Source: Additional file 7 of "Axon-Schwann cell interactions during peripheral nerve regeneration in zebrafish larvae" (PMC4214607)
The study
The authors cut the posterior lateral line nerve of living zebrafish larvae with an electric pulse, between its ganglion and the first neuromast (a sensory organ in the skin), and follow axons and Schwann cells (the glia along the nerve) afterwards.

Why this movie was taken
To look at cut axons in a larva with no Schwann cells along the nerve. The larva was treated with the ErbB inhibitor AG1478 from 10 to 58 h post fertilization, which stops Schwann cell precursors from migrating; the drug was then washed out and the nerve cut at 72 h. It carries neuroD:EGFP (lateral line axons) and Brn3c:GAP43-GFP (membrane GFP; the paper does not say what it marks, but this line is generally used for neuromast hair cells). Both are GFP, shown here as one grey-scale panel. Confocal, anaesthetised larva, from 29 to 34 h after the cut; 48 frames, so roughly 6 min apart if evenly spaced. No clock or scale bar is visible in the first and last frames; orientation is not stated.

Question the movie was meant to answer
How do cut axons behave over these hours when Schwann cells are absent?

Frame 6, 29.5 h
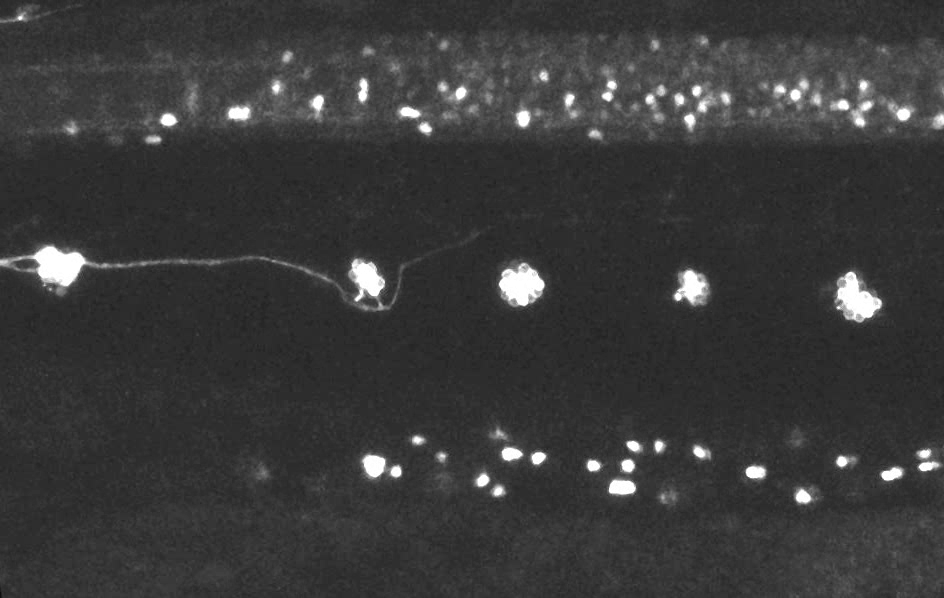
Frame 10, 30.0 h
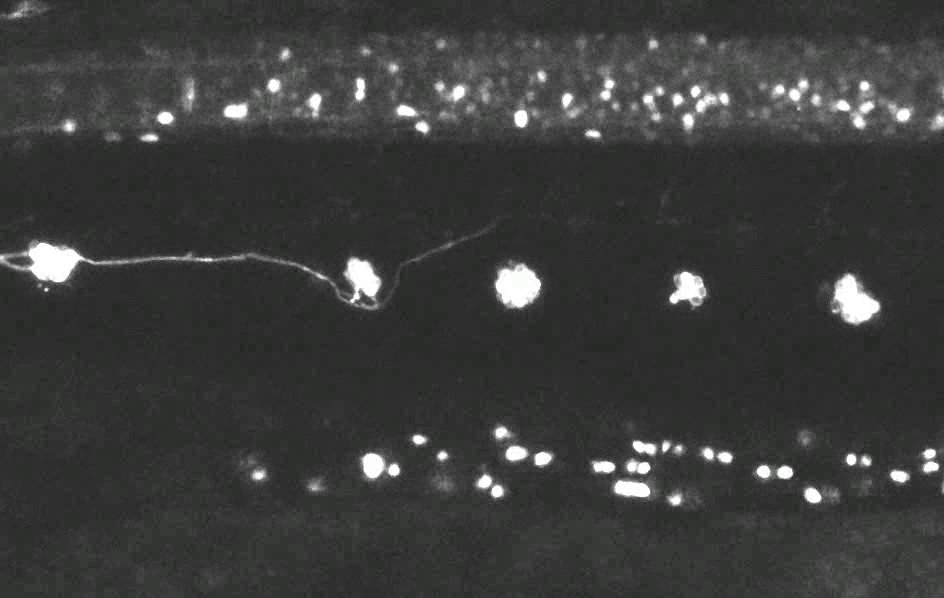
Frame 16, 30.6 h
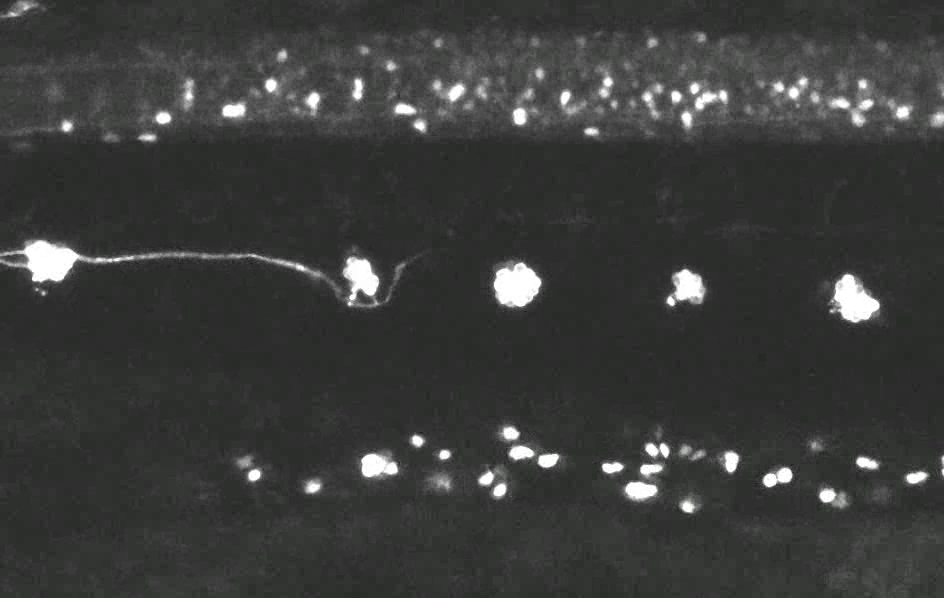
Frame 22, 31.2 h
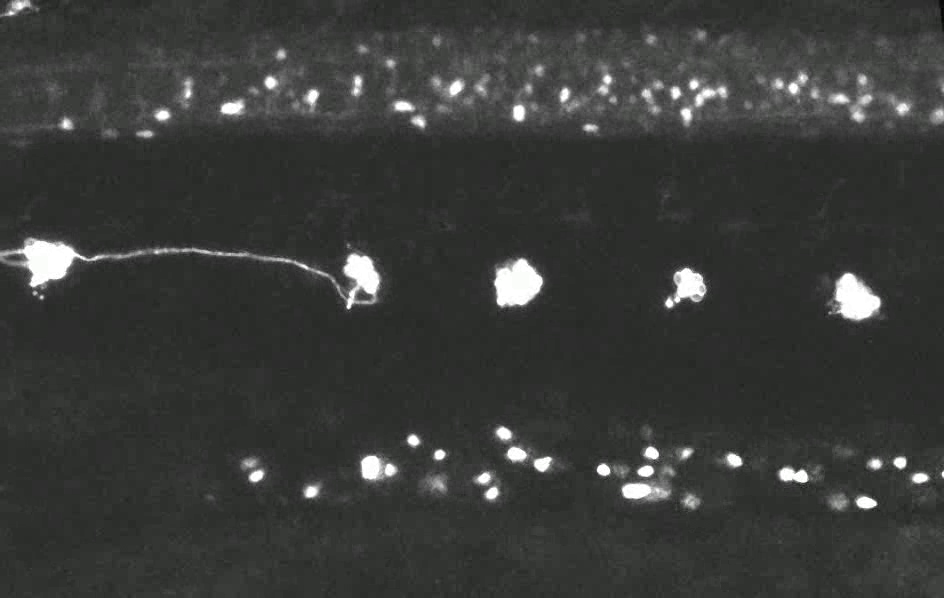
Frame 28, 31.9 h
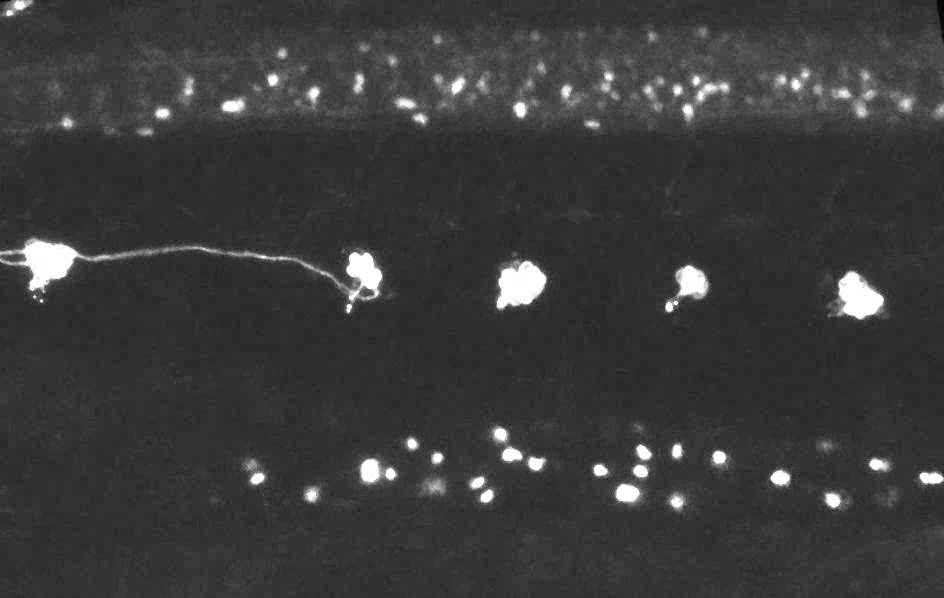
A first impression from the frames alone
Bulb-tipped hair-cell processes lengthen for hours in the same direction on several neuromasts. Seen: a small bulb beside the fourth neuromast at about 29.4 h becomes a thin stalk with beads near its tip, roughly as long as the hair-cell cluster is wide by 34.0 h. Similar processes or dots appear on the first, second, third and fifth neuromasts, nearly all pointing ventrally and toward the ganglion, with or without an axon. Known: hair cells carry apical bundles with a long kinocilium, and a membrane GFP can outline them. Inference: bundles or apical membrane tethers are probably being dragged over. The blank corner appearing at the posterior dorsal edge after about 31 h suggests the movie was registered while the larva slid tailward, and tips stuck in the mounting gel would then lag toward the head. Real growth of a hair-cell process after denervation is the more exciting alternative.

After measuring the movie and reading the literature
Drifting larva drags its snagged hair-cell tips
In one mounted fish larva, bright threads lengthen from the skin sense organs in one direction, but on four of five organs their tips stay almost still relative to the microscope while the body slides away, so they are most likely being dragged rather than growing.

The larva has a cut lateral line nerve and no Schwann cells, and its hair cells are outlined in green. The first reader saw bulb-tipped threads lengthening from several neuromasts and suspected drag. The threads are real, and drag is well supported on four of five neuromasts; the fifth is mixed.

What would settle it fully (raw stack, depth series with a kinocilium marker, uncut or differently mounted larvae) is not available, and neither of the two other movies opened carries the needed label.

On the fourth neuromast a small bulb becomes a thin stalk with two bulbs; the third has parallel stalks to one bulb; the others have beaded strands. Tip-to-cluster distance rises on 5 of 5 neuromasts, for example 15.7 to 53.8 pixels on the fourth, toward the ventral, headward side.

The movie was aligned to the larva, so the border of the camera field creeps across it and records how the larva moved. From frame 27 to 48 the border shifts 19.5 pixels headward. All five tips tracked on neuromasts 1-4 shift 15.5-18.9 pixels the same way; the clusters of neuromasts 2-5 hardly move and the first moves 6.2. A rigid motion fitted to the tips predicts the border to 2.4 pixels, against 10.3 for clusters. Along the main drift axis, then, these tips almost stand still and the body leaves them.

Several measurements go against a simple story. On the fifth neuromast the early bead agrees with drag, but a later process does not reliably do so, and a tailward outgrowth clearly moves with the body instead. Along the ventral axis the first neuromast's tips do not follow the border, though those of 2-4 do. Tips lag by up to a fifth. Detrended correlations and rotation did not discriminate.

Growth remains the main rival. Hair cells make larger basal projections when afferents are missing, but those extend and retract and belong to young cells; growth here would have to match the drift on four organs. I put drag at about 88% for neuromasts 1-4. That the threads are apical bundles, and that cupula or agarose is the anchor, is untested, as is stretch against tilt.

The source paper uses the movie only for the axon; the passages read and Figures 8-10 do not mention or show the threads. This is a mounting artefact I did not find described: a caution for reading hair-cell shape in drift-corrected movies.

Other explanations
1. Active growth after denervation, about 6% for NM1-4; cannot be excluded for the NM5 tailward outgrowth, which moves with the body. FOR: PMC4441055 reports hair-cell projections up to 15 um, larger without afferents. AGAINST: those are basal, extend and retract, and come from young cells; here the five NM1-4 tips hold nearly still along the main drift axis in camera coordinates, so growth would have to match the drift on 4 separate organs.
2. Growing or regrown axon branches, about 3%. AGAINST: NM3-5 have no visible axon and lengthen as well.
3. Display or registration creating the threads, about 3%. AGAINST: sharp, organ-specific structures, absent at mirror positions on NM1-4.
Versions within drag, not separable here: (a) fixed-length kinocilium or bundle tilting over; for: control kinocilia of 10-15 um exist (PMC8555980); against: no clear plateau in the projected length of most tracks by f48 (a check plot). (b) True stretching or a drawn-out membrane tether. (c) An extruded fragment stuck in the medium and trailing a tether; for: bright knots and the beads beyond NM1.

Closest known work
Nearest: PMC4441055 (Dow et al. 2015; passages opened). Lateral line hair cells send out basal projections up to 15 um, larger when afferents are ablated. Same: hair-cell processes, missing afferents, larvae in agarose. Different: basal, dynamic, young cells; no link to body drift in the passages read.
PMC8555980 (passages opened): strong water motion pushes hair cells to one side and damages kinocilia; control kinocilia 10-15 um. Same: mechanical deformation. Different: acute water waves, no slow drag in a mount.
PMC10299642 (passages opened): bulb-tipped kinocilia on Saxo2 overexpression; similar shape, genetic cause.
PMC12746713 (passages opened) and PMC11765562 (passages opened): background on kinocilium length and cupula.
Nine searches of titles and abstracts found no report of hair-cell processes dragged by a drifting mounted larva. What is left as new is only the description of this mounting effect; a methods note or figure legend could contain it without the search finding it.

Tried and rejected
- Detrended correlation with the field edge: clusters also 0.53-0.93; dropped as evidence.
- Rotation of edge against rotation of the tip set: r 0.60, clusters 0.55; not used.
- Second NM5 process: first track failed (slope 0.15); redone by furthest point at three thresholds, slopes 0.01-0.49. Kept as a non-confirming result.
- Tailward NM5 outgrowth tested as a further case: follows the body (slopes -0.03 to 0.06). Kept as a counterexample.
- First edge-fit script stopped with an error because f24 had no usable edge; rerun on f27-48.
- Repeat in Additional files 6 and 8: label absent.
- Micrometre calibration: not attempted, no scale bar.

